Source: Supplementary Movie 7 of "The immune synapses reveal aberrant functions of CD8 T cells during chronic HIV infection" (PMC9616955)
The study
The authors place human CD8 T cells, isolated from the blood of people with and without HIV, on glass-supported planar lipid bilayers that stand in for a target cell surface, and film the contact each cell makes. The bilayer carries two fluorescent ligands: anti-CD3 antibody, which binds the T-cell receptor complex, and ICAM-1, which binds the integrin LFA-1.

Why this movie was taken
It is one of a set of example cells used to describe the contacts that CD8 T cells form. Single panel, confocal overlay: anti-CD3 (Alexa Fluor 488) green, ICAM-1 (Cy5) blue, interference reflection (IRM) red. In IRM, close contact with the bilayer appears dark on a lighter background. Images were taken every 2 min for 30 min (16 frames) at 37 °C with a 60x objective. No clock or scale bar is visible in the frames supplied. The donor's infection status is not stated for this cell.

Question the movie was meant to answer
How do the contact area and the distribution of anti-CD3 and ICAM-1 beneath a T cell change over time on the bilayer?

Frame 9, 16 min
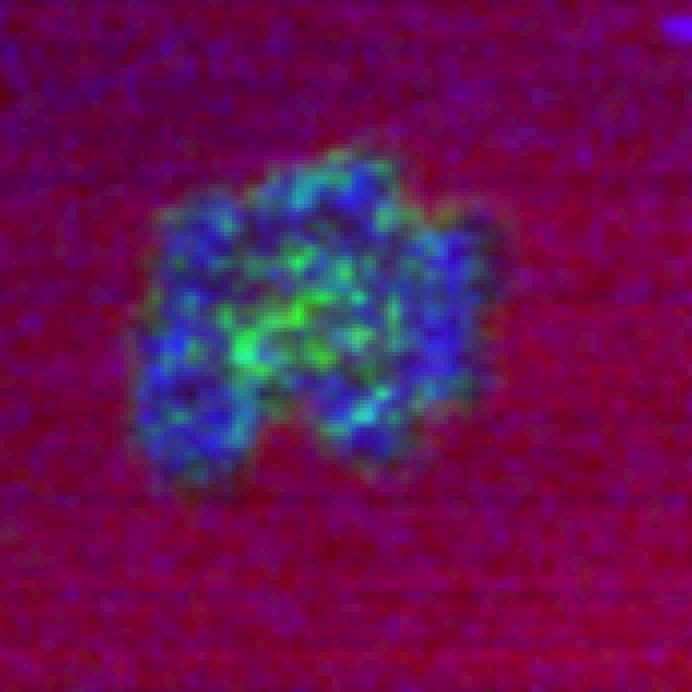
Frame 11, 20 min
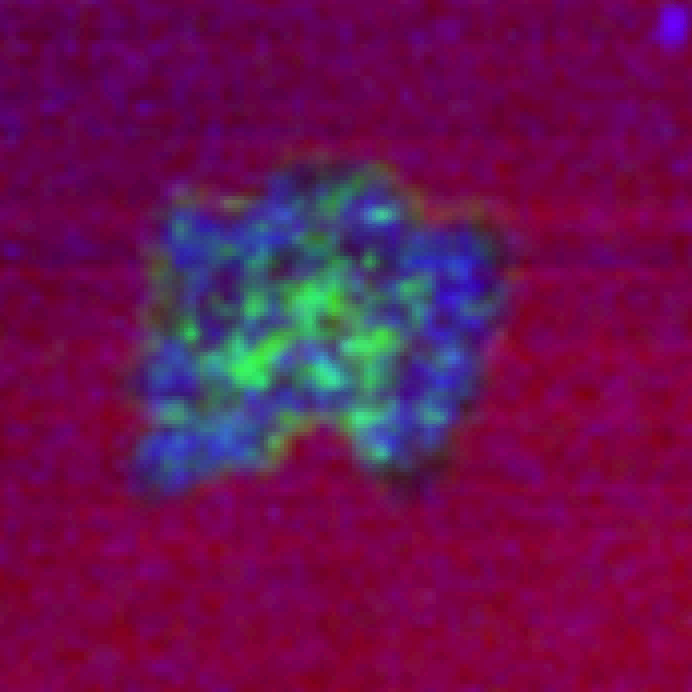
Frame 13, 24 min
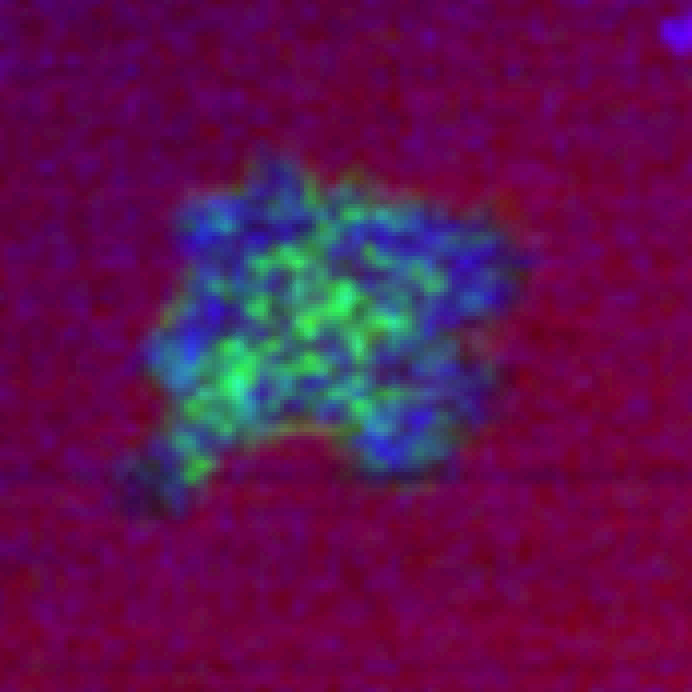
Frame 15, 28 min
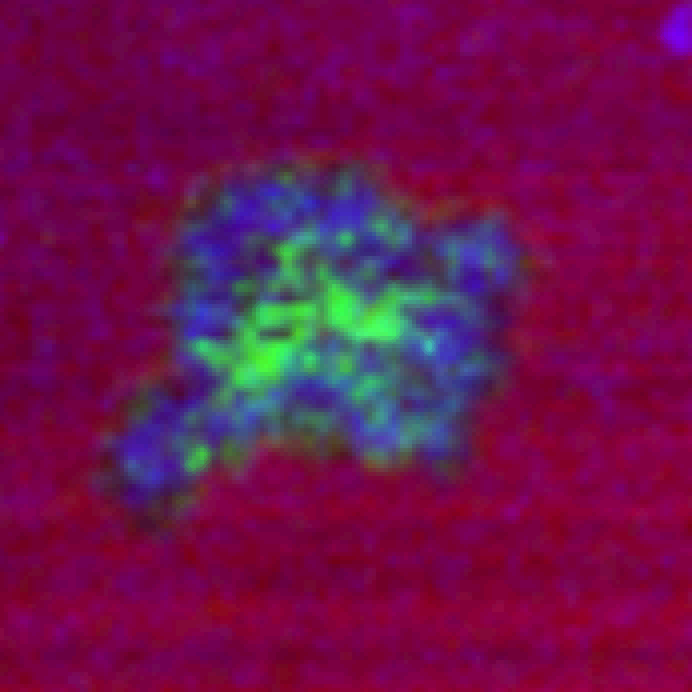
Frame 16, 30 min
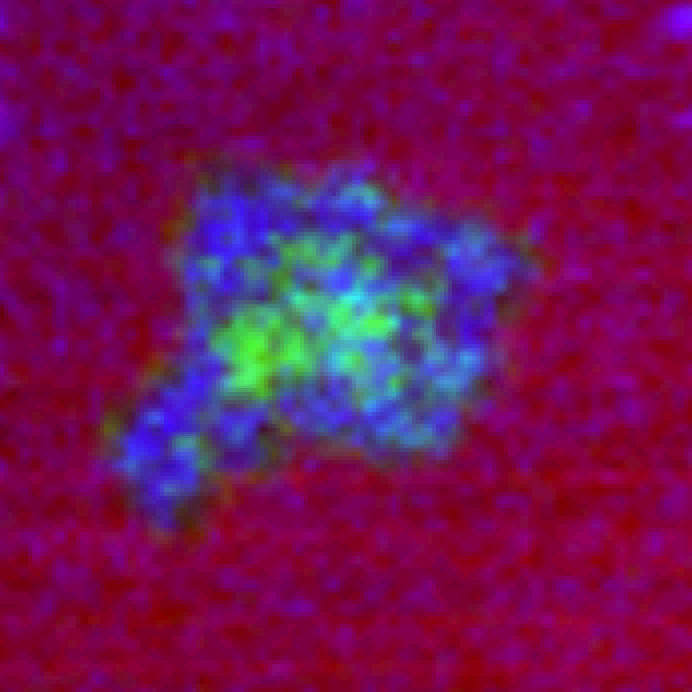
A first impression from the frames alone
Two receptor foci keep nearly the same places for about 16 min while the pattern around them breaks up and regathers. Seen: in every frame from 14 to 30 min a bright anti-CD3 concentration lies beside the notch, at the base of the left-hand lower lobe, displaced by only a small part of the contact width. A second lies across the middle from about 16 min, drifting slightly toward the far upper lobe. The band, clumps, arc, mesh and two-domain patterns in the notes can all be read as these two foci with changing bridges between them. A small static object at the field corner barely moves, so stage drift does not create or hide this. This qualifies the notes' picture of general reshuffling. Known: inward actin flow normally converges on one centre. Inference: the cell may have two flow sinks, or receptor clusters held by local anchoring, adhesion or a bilayer irregularity. The 2 min interval cannot show that the same molecules stay.

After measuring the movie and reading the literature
One receptor patch stays put under a cell
Under one spread T cell, a patch of receptor-binding antibody keeps almost the same place in 9 of 9 frames from minute 14 to 30. A second, broader group is clear in 5 of 5 frames only from minute 22, and the dimmer gap between them is no deeper than a single grainy cloud would give.

A T cell on a bilayer usually draws bound receptor into one central patch. The first reader saw two patches keeping their places in a 'multifocal' cell. The test that claim most needs came out against it: the gap between the two sites is no deeper than one smooth cloud with this movie's grain would give. Actin and exchange of molecules were not imaged, so no cause can be tested.

What remains is one persistent patch in one cell. At the base of the left lower lobe, a bright maximum is present in 9 of 9 frames from 14 to 30 min and is the brightest in 7. It exceeds four kinds of randomised control, and when chosen in half the frames it reappears in the other half at the 99.9th percentile or above. Small tracker scatter proves nothing, since random seeds do nearly as well.

The middle site is a pair of maxima. It is found near its final place in 5 of 5 frames from 22 min and 0 of 4 before, although that area was already bright earlier and its sites hold partly over the whole interval. Further sites also persist, and the remaining anti-CD3 and the ICAM-1 pattern keep some memory too. So 'two foci' is too tidy. The reshuffling is largely near-pixel detail; the coarse cloud is stable. The corner object is clipped and is not a fiducial, but neither of two registrations moved the first patch.

Bright field of the same cell places the brightest anti-CD3 mainly under the cell body, by eye. ICAM-1 and anti-CD3 become more exclusive from 20 min, though not steadily over the whole interval. I infer incomplete gathering into one lobed zone. Local holding of the first patch is the main rival; two flow sinks are least favoured.

In other cells, two persistent foci repeat in 0 of 1 multifocal cell; one focus repeats marginally. The mature and kinapse cells show one maximum in nearly all scored frames, and in the focal cell two spots fuse.

The paper reports fusion without full segregation, shows joined bright lobes, and its kymograph contains lasting streaks. Supplementary Figs 1-3 add no focus positions. The nearest known result is failed receptor centralisation on immobile ICAM-1. What is new is a measured persistence in a single cell, of low interest.

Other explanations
1. A held by local anchoring, adhesion or a bilayer irregularity (about 20%). For: A keeps its place in 9/9 frames to about one acquired pixel. Against: no ICAM-1 excess at A (-0.09, within one SD of 0.11) and no signal above the contact mean in frames 3-4, which speaks against a fluorescent defect. A non-fluorescent immobile patch is not excluded; lab frame and cell frame cannot be told apart because the cell barely moves.

2. Two actin-flow sinks (about 7%). For: persistent sites at A and in the middle. Against: gap not beyond chance; the middle is a pair; additional persistent sites exist; 0 of 1 repeat. No actin image, so the cause is untested.

3. Early kinapse polarity, A at the future tail base (about 8%). For: the left lower lobe narrows into a tail after 24 min; in Movie 5 anti-CD3 ends at the rear. Against: A does not move into the tail; the contact centroid shifts only about 5 px.

4. Chance, noise or drift (about 5% for A; substantial for 'two separate foci'). A survives four nulls and held-out tests. The separateness of A and B does not survive.

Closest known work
Nearest: PMC12993941 (passages opened). Immobile ICAM-1 on bilayers yields multifocal synapses whose TCR microclusters fail to centralise because actin flow fails. Same: spread contact, receptor not gathered to one centre. Differs: clusters stay peripheral and ICAM-1 immobilisation is imposed; here the spots are central and no immobilisation is intended.

PMC9616955 (source, passages opened): same cell; multifocal label, cluster fusion and kymograph streaks, no focus tracking seen.

PMC2912367 (passages opened): TCR clusters held by fabricated barriers while actin flows. Differs: imposed barriers, Jurkat cells, no ICAM-1.

PMC5638602 (passages opened): Th2 multifocal synapses on pMHC/ICAM-1 bilayers. Differs: helper cells; no focus positions over time in the passages read.

PMC5778112 (search abstract only): integrin engagement slows actin flow.

Left as new: only the measured persistence of one receptor focus for 16 min in one multifocal CD8 cell.

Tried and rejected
- 'Two separate foci' by gap depth: came out within the hump-plus-grain null.
- My earlier 'B appears only from 22 min' as a founding time: softened, because the middle was bright before A and middle sites hold partly over 8-16.
- Corner-object registration: clipped object; applied anyway, A unchanged in place but lower.
- Edge-distance normalisation gave a second peak at the notch (103,90), not taken as B.
- Tracker scatter as evidence: random seeds nearly as tight.
- IRM outline, tip and notch tracking failed in a check and in frame 12 of; those SDs are unused.
- Movie 15 static spots unreliable in one axis, SD 3.1 px.
- p values in a check are nominal: sites chosen on the same, time-correlated frames.
- Planted-cluster control missed 6/60.

